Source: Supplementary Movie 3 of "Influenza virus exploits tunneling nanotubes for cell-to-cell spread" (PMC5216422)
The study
The authors image tunneling nanotubes (TNTs), long thin membranous extensions that connect one cell to another, in cultured human lung epithelial cells (A549), and test whether influenza virus material can pass through them.

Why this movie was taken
It belongs to the basic description of TNTs over time in live A549 cells; no infection or drug is mentioned for it. Cells were filmed at 37 °C and 5% CO2 on a confocal microscope, with Z-stacks at each time point. Single panel, scale bar 10 µm. Red is probably the membrane dye DiD and green probably DiO, from two separately labelled populations mixed together; the caption does not name the dyes. No clock is printed and no structure is labelled. Timing is unsure: the legend for this number says every 10 min for 8 h, but the file has only 15 frames, which fits better the 30 min for 7 h given for Movies 2 and 4, so the file may be one of those.

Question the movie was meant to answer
How do the cells, and any thin extensions between them, change over several hours?

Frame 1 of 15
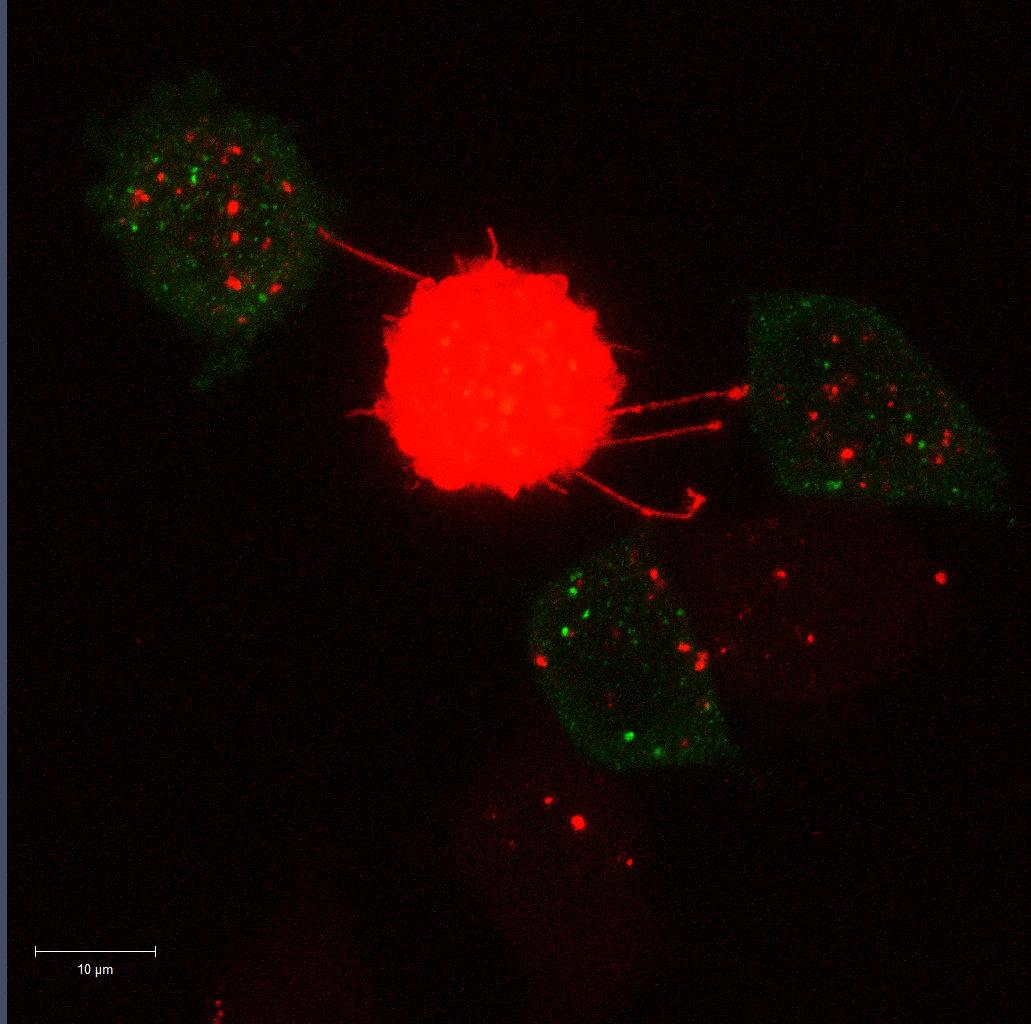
A549 cells, a human lung epithelial line, can reach each other through tunneling nanotubes: thin, membrane-covered extensions, in other work usually cored by actin and held above the dish, which can let cytoplasm or vesicles pass between cells. Two populations, probably stained with the lipophilic dyes DiD and DiO, were mixed so that an extension's dye shows which cell supplied its membrane. The movie follows how such extensions persist, form or retract over hours.

At the start, one intensely DiD-loaded cell, rounded and about 19 µm across with a knobbly surface, is sending out several processes. One about 10 µm long runs straight to the edge of a DiO cell; another ends in a swollen tip at a second DiO cell. A third stops just short of that cell, and a fourth bends to a hooked end at the near margin of a faint DiD neighbour, so it may be touching that cell. Short spikes, probably filopodia or retraction fibres, stud the rest of its surface. Contact alone does not show an open channel. The rounding could mean incomplete spreading, mitosis or stress; one frame cannot decide.

The DiO cells already contain DiD-positive puncta, probably endocytic vesicles. These may have come through nanotubes, but shed membrane, vesicle uptake or residual dye could equally explain them, especially as fainter DiD cells nearby carry similar puncta.

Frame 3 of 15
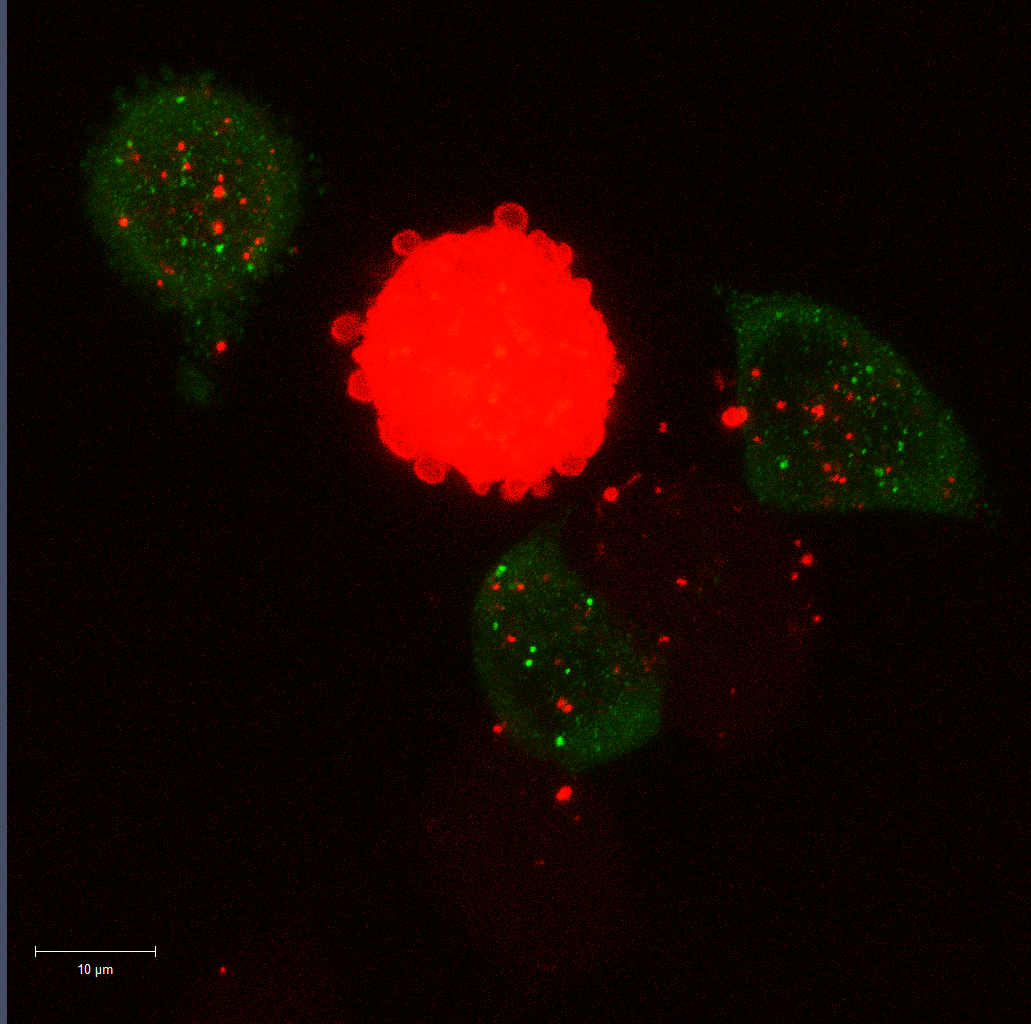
The DiD cell has lost all its visible long connections and is now blebbing. Within one frame it had lost contact with both DiO cells. The two processes facing the more angular DiO cell shrank to stubs and left bright DiD bodies where their tips had been, which suggests they broke and were not simply reeled in. The tip described as stopping short may therefore have been anchored too. The hooked process shortened to a bulb-ended strand, and a tailed fragment nearby is probably its remnant. Movement out of the imaged depth could mimic some of this loss.

The faint DiD neighbour is crawling: its rear edge advanced about 10 µm and its body now lies against the DiD cell. The bulb at the end of the hooked process shifted along with that neighbour's margin, which suggests the two were touching.

Rim-lit spherical blebs, about 2-3 µm wide, now replace the DiD cell's spikes. In other cells, blebs form when cortical pressure pushes membrane off the actin cortex, during division, early apoptosis or light stress; this frame cannot say which.

Membrane left on a neighbour offers the DiO cells a route to DiD puncta without an open channel, though uptake is not shown. The DiO cells keep changing shape, so they remain active.

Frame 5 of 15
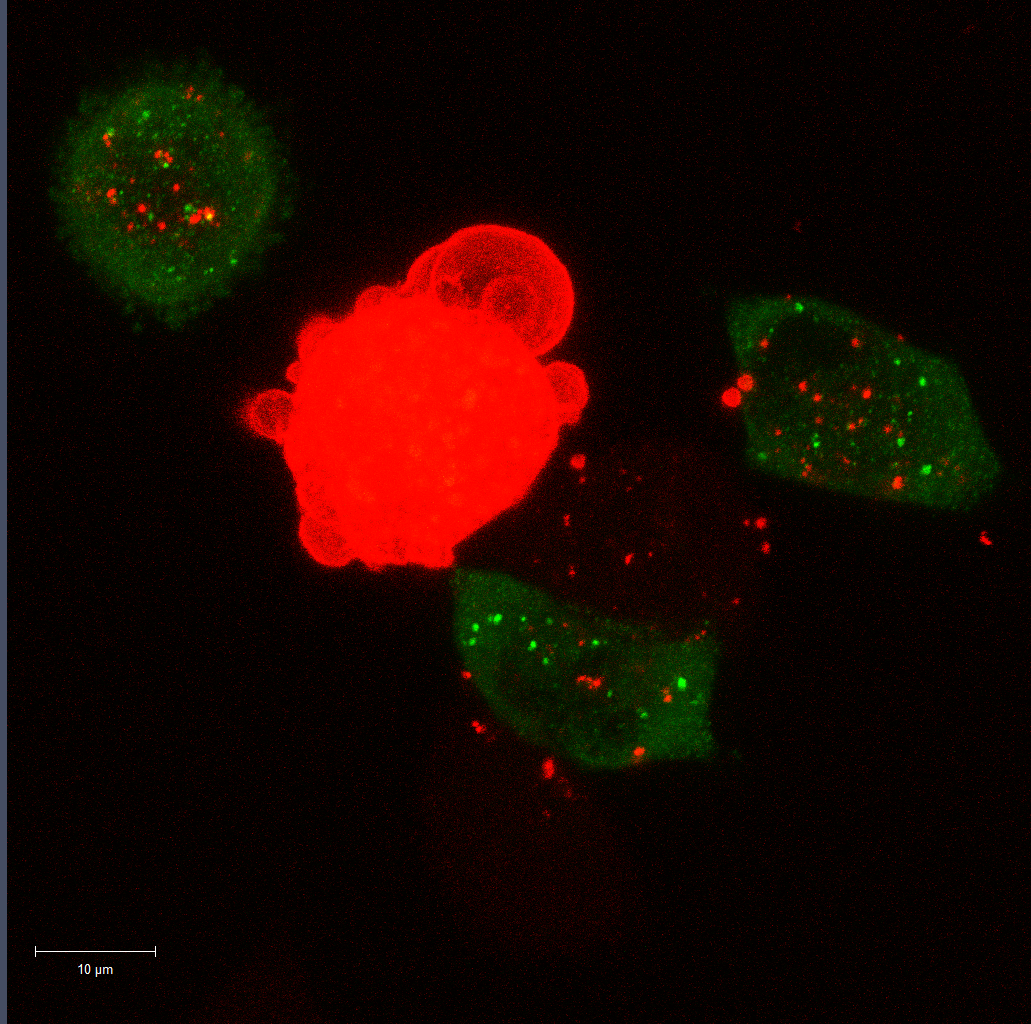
The DiD cell is losing its hold on its own membrane: small blebs gave way, in the latest interval, to a giant bleb about 14 µm wide. Its rim is bright but its interior dim, so it probably holds mostly fluid cytosol, with few of the dye-loaded membranes that fill the cell body. The smaller sphere seen within it could be a second bleb lying over or under it. In other cells, blebs this large follow widespread detachment from the actin cortex, often with swelling, in injury or death. That makes injury, perhaps from light, more likely than division, but does not prove death.

The faint DiD neighbour kept crawling, about 4 µm more, and the DiD cell is now flattened along it. The DiD cell also meets the lower DiO cell at a corner, a broad contact and not a nanotube; that DiO cell withdrew its pointed tip, then spread again. The upper DiO cell pulled in its tail and rounded up.

The body left on the other DiO cell is now two spheres still at its edge, so uptake there is not yet evident. No long connection has re-formed.

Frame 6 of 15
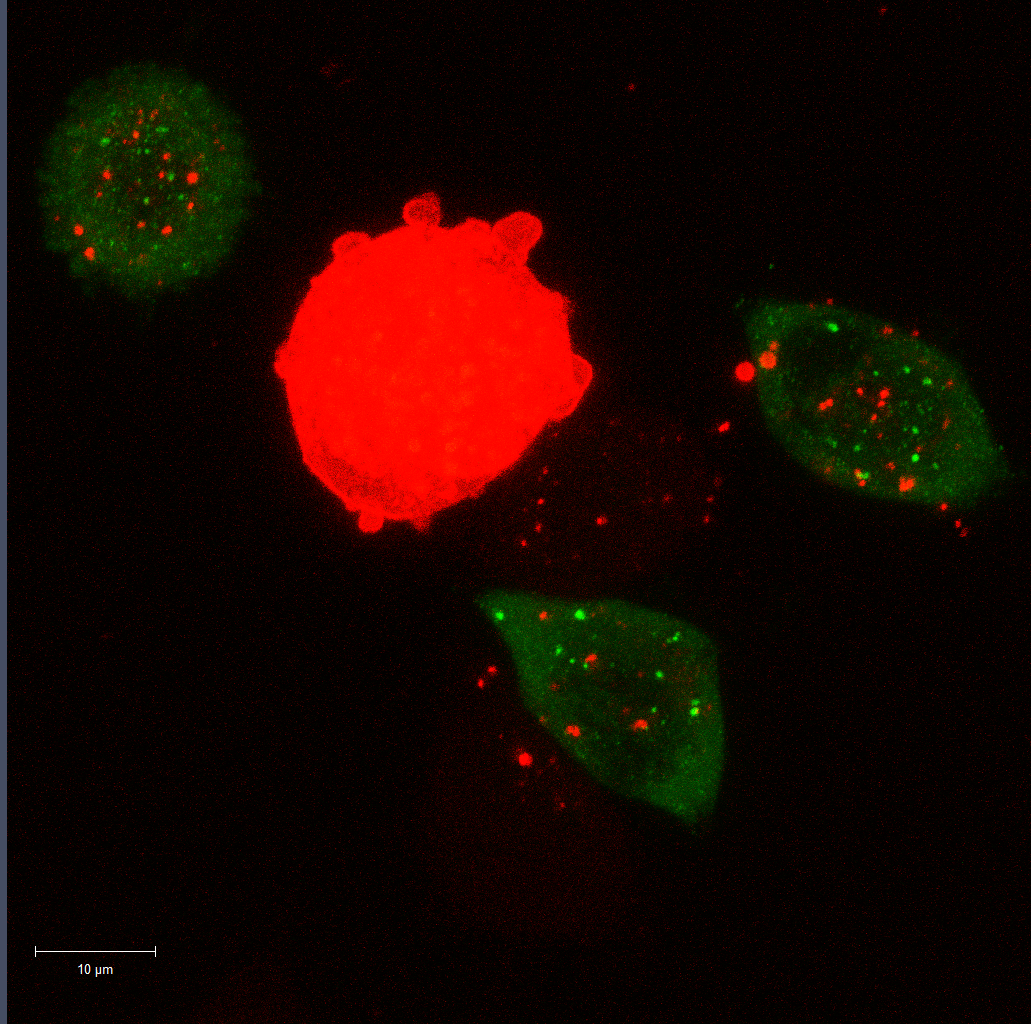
The DiD cell has regained hold of its membrane: the giant bleb is gone and the body is rounder, about 24 µm across, with only a few 2-4 µm blebs. No detached sphere of matching size lies nearby, so the bleb was probably reabsorbed, though bursting or drifting out of view is possible. In other cells, a cortex re-forms inside the bleb and myosin is thought to pull it back, over a minute or two (PMC4632591), so several blebs could come and go unseen between frames. Such recovery needs energy, which weakens my earlier leaning toward injury: this looks more like reversible blebbing in a living cell, though stress remains possible.

The broad contact with the lower DiO cell has parted, and that cell keeps a pointed corner facing the DiD cell. The faint DiD neighbour has crawled several micrometres farther and now fills the space between them, lying along the DiO cell's edge, so it may have helped separate them. No thread is visible across the parting, although the neighbour's own dye could hide a dim one.

On the other DiO cell, one DiD sphere now overlaps the cell margin while its partner stays outside. This could be early engulfment, or the edge spreading beneath it.

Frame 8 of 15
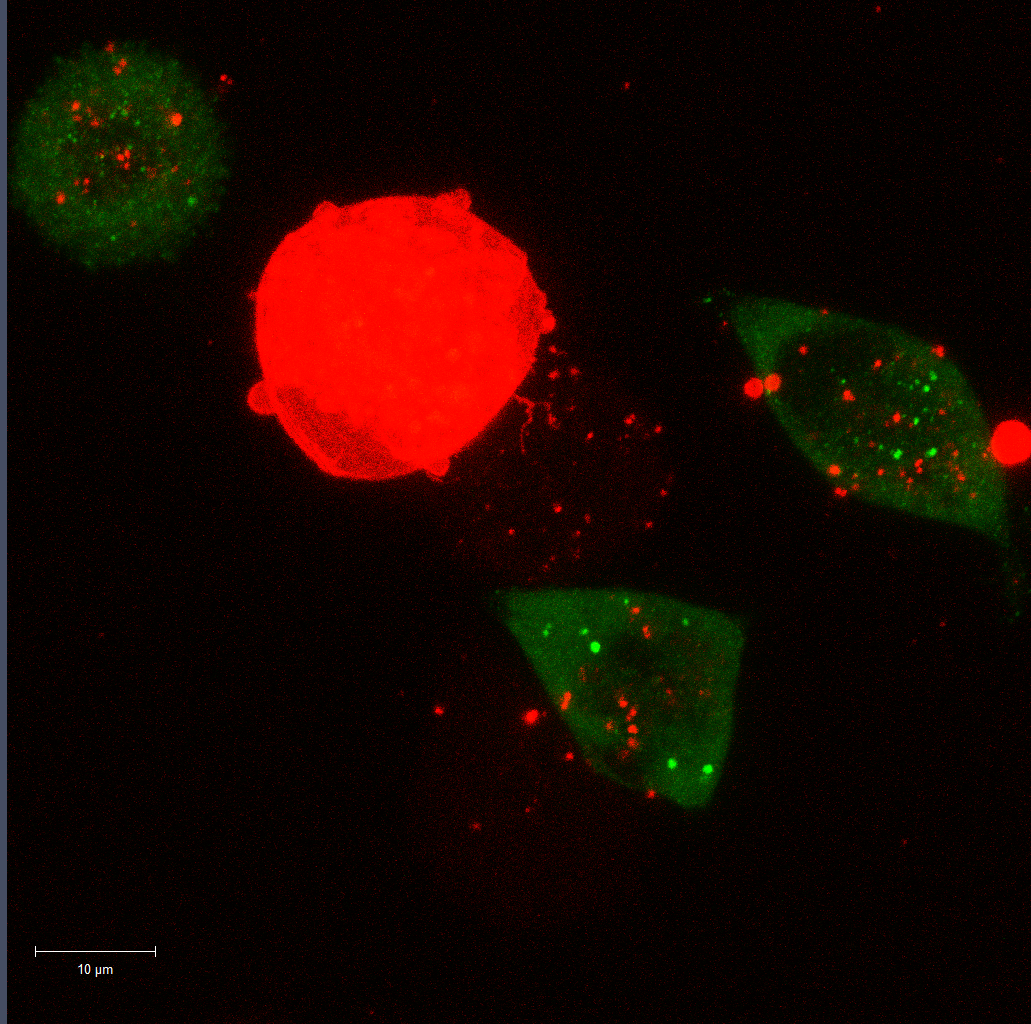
The DiD cell keeps blebbing while its edge draws back a few micrometres over the faint DiD neighbour, uncovering a fine branched thread, about 5 µm long. Because the thread appears where the cell body has withdrawn, and a spur of it showed at the edge one frame earlier, it is probably a retraction fibre or membrane tether left behind rather than a new outgrowth. It is wavy, not taut, and reaches no DiO cell, so it is not clearly a nanotube; with both cells carrying DiD, its owner is uncertain. Puncta beside it could be fragments of such tethers or the neighbour's own vesicles, newly uncovered. The neighbour is still crawling, about 5 µm over this interval, so the two cells stay overlapped.

A broad, dim bulge first occupies one side of the DiD cell, then a larger one fills the opposite side, while cell size holds near 24 µm. This shifting, reversible blebbing fits repeated local cortex failure and repair.

The rounded DiO cell briefly puts out a faint DiO process of its own, about 8 µm long, pointing away from the DiD cell and gone one frame later.

The sphere pair still straddles the other DiO cell's margin, so the engulfment I suggested has not progressed. A DiD sphere about 4 µm wide now touches its far side, origin unseen.

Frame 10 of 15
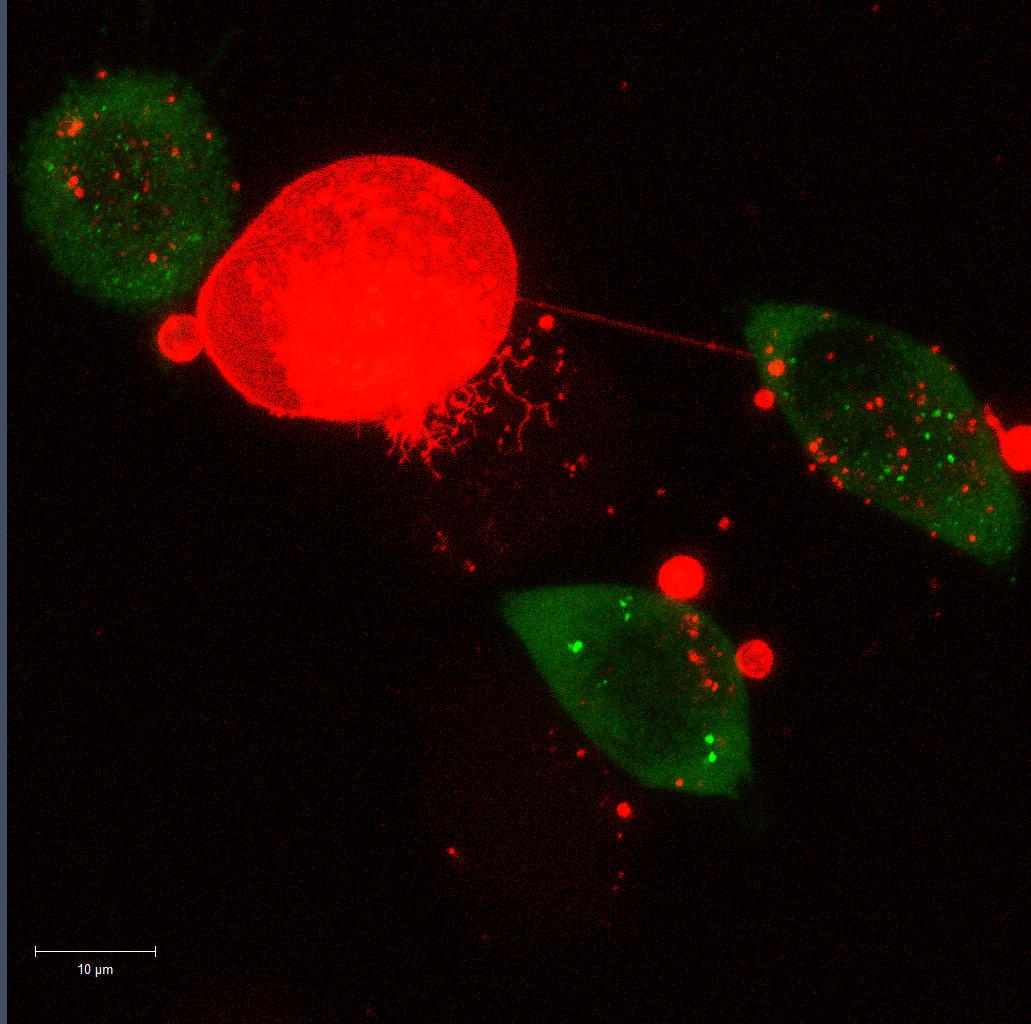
A long connection has returned: a taut DiD-positive thread, now about 20 µm long, joins the DiD cell to the DiO cell carrying the sphere pair. It first shows as an incomplete strand ending at one sphere, then reaches the DiD cell's edge. The cells were already far apart, so it was not freshly drawn from a visible contact; it may be a new outgrowth, as the authors' legend for this sequence implies, or a tether surviving from the first connection that was too dim or out of depth. This is a good nanotube candidate, but its small swelling has not been tracked as cargo and an open channel is unproven.

The DiD cell and the rounded DiO cell have moved toward each other until their edges meet, with a 4 µm DiD sphere beside the contact. The DiO cell also bears several short DiO processes on its far side, so extensions are not unique to the DiD cell. The DiD cell's dim bulge moved to the side of the contact as most small blebs disappeared.

A dense brush has joined the branched thread at the DiD cell's trailing edge, strengthening the retraction-fibre reading. The thread itself stayed in place while both the DiD cell and the crawling neighbour moved, which favours anchorage to the dish.

Two DiD spheres, 3–4 µm wide, now touch the lower DiO cell. They may be shed blebs, but their source was not seen.

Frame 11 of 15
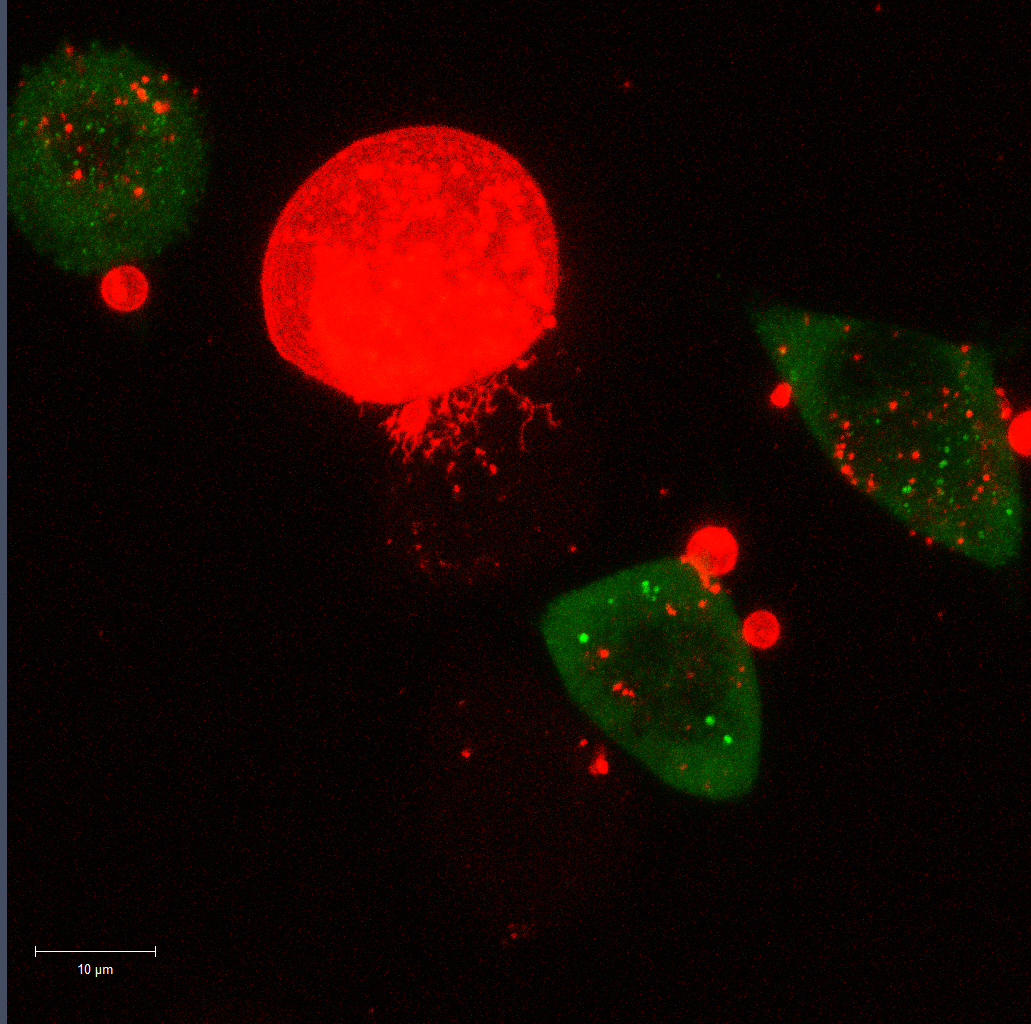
The DiD cell has reversed course: its body shifted about 4-5 µm back toward the DiO cell at the far end of the long thread, and that thread is no longer visible. The gap it spanned shortened from about 20 to 16 µm, so simple overstretching is unlikely to have broken it. It may have detached and retracted, or slackened out of the imaged depth. This nanotube candidate was therefore short-lived or only intermittently visible. The sphere pair at its other end now appears as one irregular body, perhaps merged or partly taken up.

The meeting with the rounded DiO cell was brief: both cells backed away, the DiD cell's dim bulge shrank and its body rounded up, and a gap of about 6 µm opened without a visible thread. For the DiD cell this looks like a bleb-led excursion, not sustained migration. The DiD sphere at the former contact stayed with the DiO cell, so it probably adheres there.

The branched thread held its position to within a fraction of a micrometre, while the DiD cell shifted and the faint neighbour crawled about 2 µm farther. That favours fibres anchored to the dish over fibres carried by the neighbour.

On the lower DiO cell, one sphere now joins DiD patches overlapping the cell edge, consistent with early uptake or membrane spreading, though overlap in depth remains possible.

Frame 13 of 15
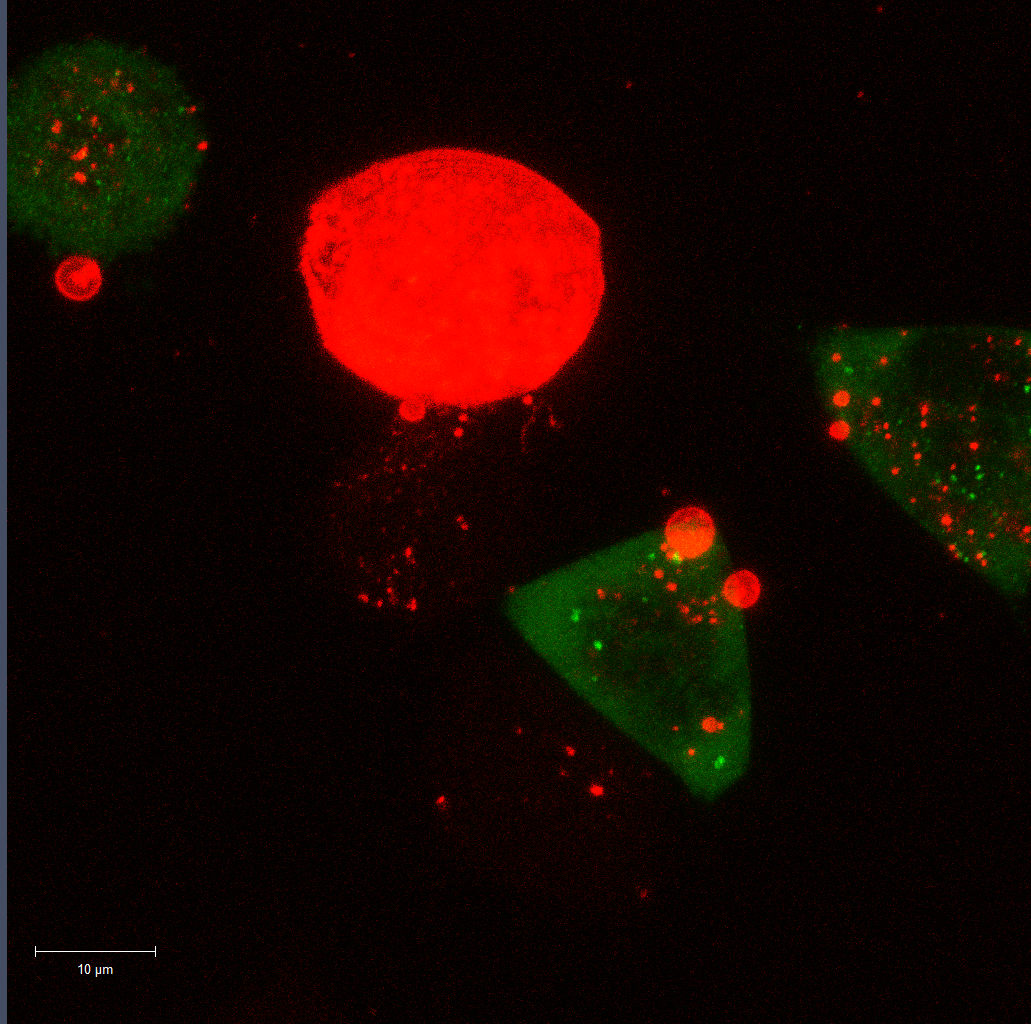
The faint DiD neighbour has crawled out from beneath the branched thread, which stays in place beyond its rear edge. The thread is therefore probably anchored to the dish, as expected of a retraction fibre, and is not carried by that neighbour. The rest of the brush thinned stepwise without being overrun. Puncta aligned over the neighbour could be beaded or broken fibres it carried off, or its own vesicles. A DiD sphere about 2 µm wide still touches the DiD cell at the brush's root.

The DiD membrane bodies now overlap the DiO cells more, while no long connection has re-formed. On the lower DiO cell, the 4 µm sphere moved from the edge to overlapping it, and its partner now overlaps slightly; DiD puncta cluster beside them, and a new body just over 1 µm wide sits at the cell's opposite end. The cell's edge advanced about 3 µm while the larger sphere moved less than 2 µm, so much of the overlap comes from the cell spreading under or over it. Engulfment remains possible.

The irregular body on the cell formerly tethered by the long thread is two spheres again, so they had not merged. They moved with that cell as it drew away, and now lie over its margin.

The DiD cell's dim bulge filled with dye-rich contents and its outline became angular, suggesting another cortical recovery.

